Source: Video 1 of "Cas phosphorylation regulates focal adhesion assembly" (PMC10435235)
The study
The authors film and perturb human epithelial cells and fibroblasts as they attach to extracellular matrix, and ask what the adaptor protein Cas (p130Cas, BCAR1), a substrate of Src-family tyrosine kinases, does in the assembly of integrin-based focal adhesions.

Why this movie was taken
It is part of the basic description of untreated cells attaching to and spreading on collagen I. The cells are MCF10A, a non-tumour human mammary epithelial line. Cas is tagged at its own gene with mScarlet (CasmSc, magenta); vinculin, a core focal adhesion protein, is expressed as YFP-vinculin (YFP-VCL, green) at near-endogenous level. Overlap of the two looks white. Imaging is live dual-colour TIRF, which shows only fluorescence close to the glass. Single merged panel; stated interval 15 s; printed clock runs from 0 to 29 min, starting just after plating. The file holds more frames than this interval predicts, so some are repeats. Scale bar 10 µm.

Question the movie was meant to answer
Where and when do Cas and vinculin each appear at the cell-substrate contact as a cell attaches and spreads, and how do their patterns compare over time?

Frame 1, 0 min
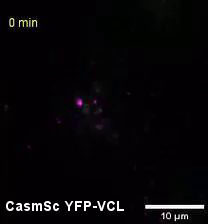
A mammary epithelial cell has just met collagen I and has hardly begun to attach. Such cells normally grip collagen through integrins, chiefly α2β1, whose tails bind talin and kindlin and so link matrix to actin. Vinculin binds talin and strengthens that link; stretching talin exposes more binding sites, but in other epithelial cells some vinculin joins talin without tension (PMC8009661). Cas is a scaffold: it docks at adhesions through its end domains, partly by binding vinculin itself in fibroblasts (PMC3901934). Src-family kinases phosphorylate its central region, which can then recruit Crk and, through DOCK180, activate Rac to drive actin-based protrusion. Because both proteins are tagged in the same cell, the movie can test whether Cas arrives with vinculin, as a passenger of mature adhesions, or on its own schedule.

At present there is no spread footprint or array of adhesions, only a few scattered spots within several micrometres. The brightest, about 1 µm across, is dominated by Cas; a few much dimmer ones nearby carry both signals. The Cas-rich spot could be an early integrin cluster, but a vesicle or cell fragment on the glass is equally possible, and one frame cannot establish order of arrival. The darkness elsewhere probably means that most of the cell, with its cytosolic Cas and vinculin, still lies above the thin TIRF layer.

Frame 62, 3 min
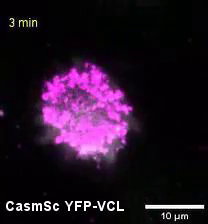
The cell is spreading in all directions on collagen by adding Cas-rich clusters at its advancing margin, with little matching vinculin. Cas brightened first at the original spot and its neighbours. These patches merged within about a minute, and the contact then widened to roughly 16 µm across with a scalloped edge. Growth from those sites makes a vesicle or debris less likely and favours early integrin clusters.

Dim haze just beyond the clusters carries both proteins, probably cytosol in blebs or protrusions nearing the glass. Because Cas outshines vinculin only inside the clusters, proximity to the glass alone does not explain its enrichment. A weak vinculin-channel signal does lie under the clusters, which could be cytosol, a little bound vinculin or crosstalk. Cas probably joins before talin is ready to hold much vinculin, whether talin still lacks tension or has not yet been recruited and activated; Cas could meanwhile help drive spreading through Rac. Only the paler lower margin hints at vinculin building up, though strong Cas could mask a weak signal.

By 3 min Cas is fading in the centre, leaving a ring: older clusters may be losing Cas, or the membrane there may be lifting.

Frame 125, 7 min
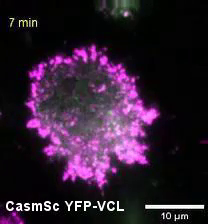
The cell keeps spreading by building Cas-rich clusters at its edge while those behind disperse, so the Cas ring moves outward. The contact grows from about 15 to 22-24 µm across, and the zone that was the rim at 3 min is now mostly depleted of Cas. Turnover of short-lived integrin clusters probably explains this better than sliding. Membrane lifting now looks less likely as the main cause of central Cas loss, because a dim haze of both proteins persists there, though darker patches may have lifted.

Advance is uneven. A Cas spot appeared about 2-3 µm beyond one flank at 4 min and was joined to the footprint by 6 min, probably an adhesion under a thin protrusion that then widened. The fastest flank and lower side now form lobes.

Most outer clusters remain Cas-dominated. Paler puncta are appearing behind the edge between those lobes, which suggests vinculin is joining as clusters age or Cas declines, but the merged signal cannot separate these.

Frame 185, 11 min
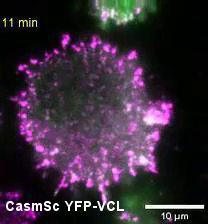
Vinculin is now joining established Cas-rich adhesions from the cell-body side. In the flank lobe that began as a Cas spot at 4 min, the inner base turns white by about 9 min and stays so, while the advancing outer part remains Cas-dominated. Because Cas is still bright at that base, the change reflects a real vinculin gain, settling the earlier ambiguity for this site. The lag of several minutes fits Cas arriving first and vinculin following, probably as talin becomes engaged and actomyosin tension exposes more vinculin sites, though neither is measured here.

The broad Cas patch on the lower flank instead breaks up between 8 and 11 min, leaving one vinculin-rich focus behind a Cas-rich edge, so probably only some early clusters mature while the rest disassemble.

Spreading continues at a moderately slower pace: the footprint reaches about 28 µm across including the lobe, and the rim resolves into separate small clusters. Thin processes, probably filopodia, extend from the lower margin.

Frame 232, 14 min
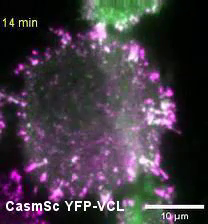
The cell is turning some Cas-rich clusters into elongated adhesions containing vinculin, and the Cas-first order now repeats at a second site. On the upper flank, Cas clusters consolidate by 12 min with little vinculin, then the inner base whitens by 13-14 min while the outer edge stays Cas-dominated. Farther down that flank, a faint spot beyond the margin becomes a bright Cas cluster by 13 min as older clusters behind it disperse, so the margin advances about 2 µm by replacement. Along the rim as a whole, the share of bright adhesion area in which vinculin nearly matches Cas rises from about an eighth at 12 min to a half by 14 min.

The older flank lobe splits into vinculin-rich bars with Cas-rich outer tips, and a streak at the lower opposite edge has the same inner-to-outer pattern. Such alignment probably reflects actomyosin pulling inward, which would expose vinculin sites in talin, but neither actin nor force is visible.

The cell is still expanding, though more slowly: the lobe edge gains about 1 µm and a process opposite it reaches past the field edge, so the cell now spans more than 30 µm and its full width is no longer visible. The paler patch at the top touches a vinculin-bright neighbour, so its vinculin may belong to either cell.

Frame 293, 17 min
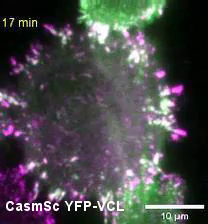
The cell is now adding vinculin to most of its older peripheral adhesions while starting new Cas-rich ones ahead of them. On the flank lobe, the bars that were vinculin-rich only at their bases become mostly white by 15-16 min, and a bottom-edge cluster and the streak at the lower opposite edge also pale. Recurrence at separate sites strengthens the Cas-first sequence, with vinculin probably following as tension opens talin.

The thin process below the lobe accumulates Cas at its tip by 15 min, then carries a thick Cas-rich adhesion. A second forms at the lobe's upper corner by 17 min. These sites lie 1-2 µm outside the vinculin-rich bars, so the cell gains a little ground by starting new adhesions beyond the old ones. Behind the lobe, a thin vinculin-containing, Cas-poor strip appears by about 16 min and runs toward the lower flank; it may be an early contractile bundle or overlapping membrane.

Farther inside, the lower-flank Cas streak shrinks to one compact white focus, again suggesting selective survival. Vinculin-bright neighbours now crowd the top and lower flank, making ownership of adhesions there uncertain.

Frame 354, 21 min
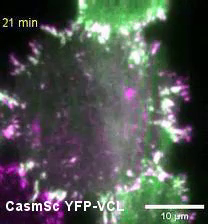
The cell now repeats the Cas-first sequence at adhesions whose Cas-rich stage was already recorded. The two Cas-rich tips at the flank lobe's corners whiten from 19 to 21 min, while smaller Cas clusters appear about 1 µm farther out. For the lower tip, which began gathering Cas by 15 min, the lag to clear vinculin gain is about 5 min. The upper-left streak also whitens. By contrast, the isolated Cas spot above the lobe loses nearly half its Cas while its modest vinculin hardly changes, so it is being dismantled instead of growing into a large adhesion. A separate Cas-rich streak starts beside the upper-flank adhesion, about 4 µm away.

A Cas-rich cluster about 1.5 µm wide appears well inside the margin by 19 min and persists without matching vinculin. It could be a new ventral adhesion, though a Cas-rich vesicle is possible; either way, Cas accumulation is not confined to the edge.

The vinculin-containing, Cas-poor strip behind the lobe strengthens by 19 min and now links the upper and lower flank adhesions. This may mark a contractile actin bundle, but overlapping membrane from a vinculin-bright neighbour could produce it too.

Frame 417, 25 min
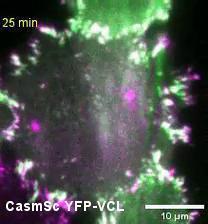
The cell is maturing its rim adhesions more than it is spreading, and one now shows the Cas-first sequence along its own length. The mainly Cas-rich streak that began beside the upper-flank adhesion lengthens outward to about 3 µm; its inner half whitens by 23 min while Cas still leads at the tip. The isolated spot nearer the lobe is a different site and survives only as a small vinculin-dominated remnant on the band, so early Cas accumulation there did not lead to a large adhesion. The upper-left adhesion also whitens, and the lobe's upper bars shift toward vinculin as a Cas-rich tip appears 1-2 µm farther out.

The vinculin-rich band strengthens between the streak's base and the lobe while its Cas falls. That position fits a contractile bundle pulling on both, but its scant Cas also fits a vinculin-bright neighbour's edge.

The inner Cas cluster has persisted for about 6 min and has lengthened from about 2.5 to nearly 4 µm, and a diffuse Cas patch across the cell condenses into a compact spot. Neither gains clear vinculin, although rim adhesions did so in 4-5 min, so they may be low-tension ventral clusters or Cas-rich membrane. Elongation makes a single round vesicle less likely for the first.

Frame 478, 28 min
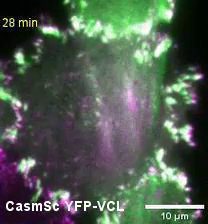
The cell is completing vinculin recruitment at its rim with little further spreading. At the streak above the flank lobe, the Cas-led outer tip seen at 25 min is white to vinculin-rich by 28 min. The lobe's upper Cas-rich tip moves out by a further 1-1.5 µm and also whitens, within about 3 min, while a few small outermost points still favour Cas. This extends the Cas-first sequence along single adhesions, probably as tension on integrin-bound talin draws in vinculin.

The two inner Cas structures diverge. The compact one is still bright at 26 min and is gone within about a minute, after 8-9 min of local Cas excess without clear vinculin gain, through either cluster disassembly or a vesicle leaving the TIRF layer. The elongated one keeps its length of about 4 µm, parallel to faint striations, until about 27 min, then dims. That persistent shape may mean a ventral cluster or membrane aligned with actin. Its upper end looks paler at 28 min, but haze containing both proteins prevents calling this vinculin recruitment.

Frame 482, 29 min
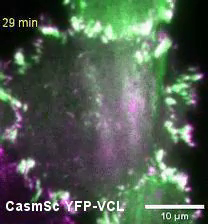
The cell ends the movie with a nearly stable visible rim: the margin in view has not advanced since 28 min, and most peripheral adhesions keep both proteins. One new Cas-rich patch brightens just outside the white upper-flank adhesion, so Cas may still be leading there, although crowding by a neighbour leaves its owner uncertain.

The inner Cas streak loses its paler upper end and shrinks to a compact Cas-rich spot inside a broader haze of both proteins. The paling was therefore probably not vinculin recruitment. The joint haze more likely means cytosol and membrane settling closer to the glass, while the spot's excess Cas still needs local enrichment, in a ventral cluster or membrane compartment.

The vinculin-rich band strengthens below the upper-flank adhesion with little Cas. It could be a tensed bundle or a neighbour's edge.

Across the movie, Cas-rich clusters formed at the advancing edge and vinculin built up later, by about 1-3 min at most single points and longer at followed tips, usually from the inner side. This order fits Cas acting early, but cannot show that vinculin requires it.

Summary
The cell spreads by building short-lived, Cas-rich clusters, probably integrin-based, at its edge, then turns some of them into adhesions that also hold vinculin. At 0 min only scattered spots touched the collagen. By 3 min Cas-rich clusters had widened the contact to about 16 µm, and by 7 min a Cas-dominated ring reached 22-24 µm as the clusters left inside it dispersed. Vinculin clearly joined the base of the flank lobe by about 9 min. The footprint was about 28 µm across at 11 min and more than 30 µm by 14 min, when it began to leave the field; spreading slowed gradually, and adhesions became discrete and elongated. Between 12 and 14 min the share of bright adhesion area in which vinculin nearly matched Cas rose from about an eighth to a half, and by 17 min to three quarters, while new Cas-rich adhesions started 1-2 µm farther out; those whitened in turn by 19-21 min. By 25-29 min the visible rim was nearly stable and most adhesions carried both proteins. Vinculin may follow as talin is engaged and put under actomyosin tension, though tension-free talin-vinculin binding is known in other epithelial cells (PMC8009661). Cas signalling through Crk, DOCK180 and Rac could promote the protrusion. Neither tension nor signalling was imaged here, but in a companion movie cells given a Src-family inhibitor or lacking both Crk and CrkL spread much less (one or two cells each).

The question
Cas appears first in quantity, in clusters at the advancing edge; vinculin follows, usually beginning on the side toward the cell body, and the patterns converge. Frames at 3 and 7 min show Cas with little vinculin, 9-17 min show inner-to-outer gain, and 25-29 min show overlap. At single points in the rim Cas reached half its peak first in about 95% of cases, with a median lead of about 1.8 min (middle half 1.0-2.8 min); for followed lobe tips, the time from first Cas to clear whitening was about 3-5 min. Vinculin is low in the early clusters, not proven absent: the vinculin-channel signal there is about a third of the Cas signal, above the roughly one eighth seen in Cas clusters of a vinculin-poor neighbour. That excess may be cytosol or weak recruitment. The movie answers the order and place clearly for this cell, but timing only partly: the display saturates in Cas, neighbours obscure some sites and one side leaves the field. It cannot show that Cas is required. Companion movies show Cas-rich clusters before vinculin-rich adhesions in a cell on fibronectin too, and β1 integrin enriched in Cas clusters from the first minutes, which supports their being integrin-based.

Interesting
1. Vinculin fills single adhesions from the inner end while Cas leads at the tip. This could reflect adhesion age or a tension gradient. The pattern is well supported, its cause uncertain. Separate channel line scans with a talin tension sensor, with and without myosin inhibition, would test it.

2. Two inner Cas-rich structures lasted for minutes without clear vinculin gain. One persisted for 8-9 min and vanished within about a minute after 26 min; the other lengthened to about 4 µm by 23 min, kept that length until 27 min, then shrank. They could be low-tension ventral clusters or membrane compartments. Confidence in either identity is low. Imaging active β1 integrin, paxillin and an endosome marker, with TIRF and epifluorescence together, would distinguish them.

3. The lower-left neighbour stays Cas-dominated from 7 to 29 min and lacks even the vinculin haze seen in the other cells, while the top neighbour is vinculin-bright. Uneven YFP-vinculin expression is the likeliest reason; delayed maturation alone would not remove the haze, though less cytosol near the glass could. Confidence is moderate to high. Per-cell YFP quantification and antibody staining for total vinculin would test this, and show whether expression shifts the measured lag.

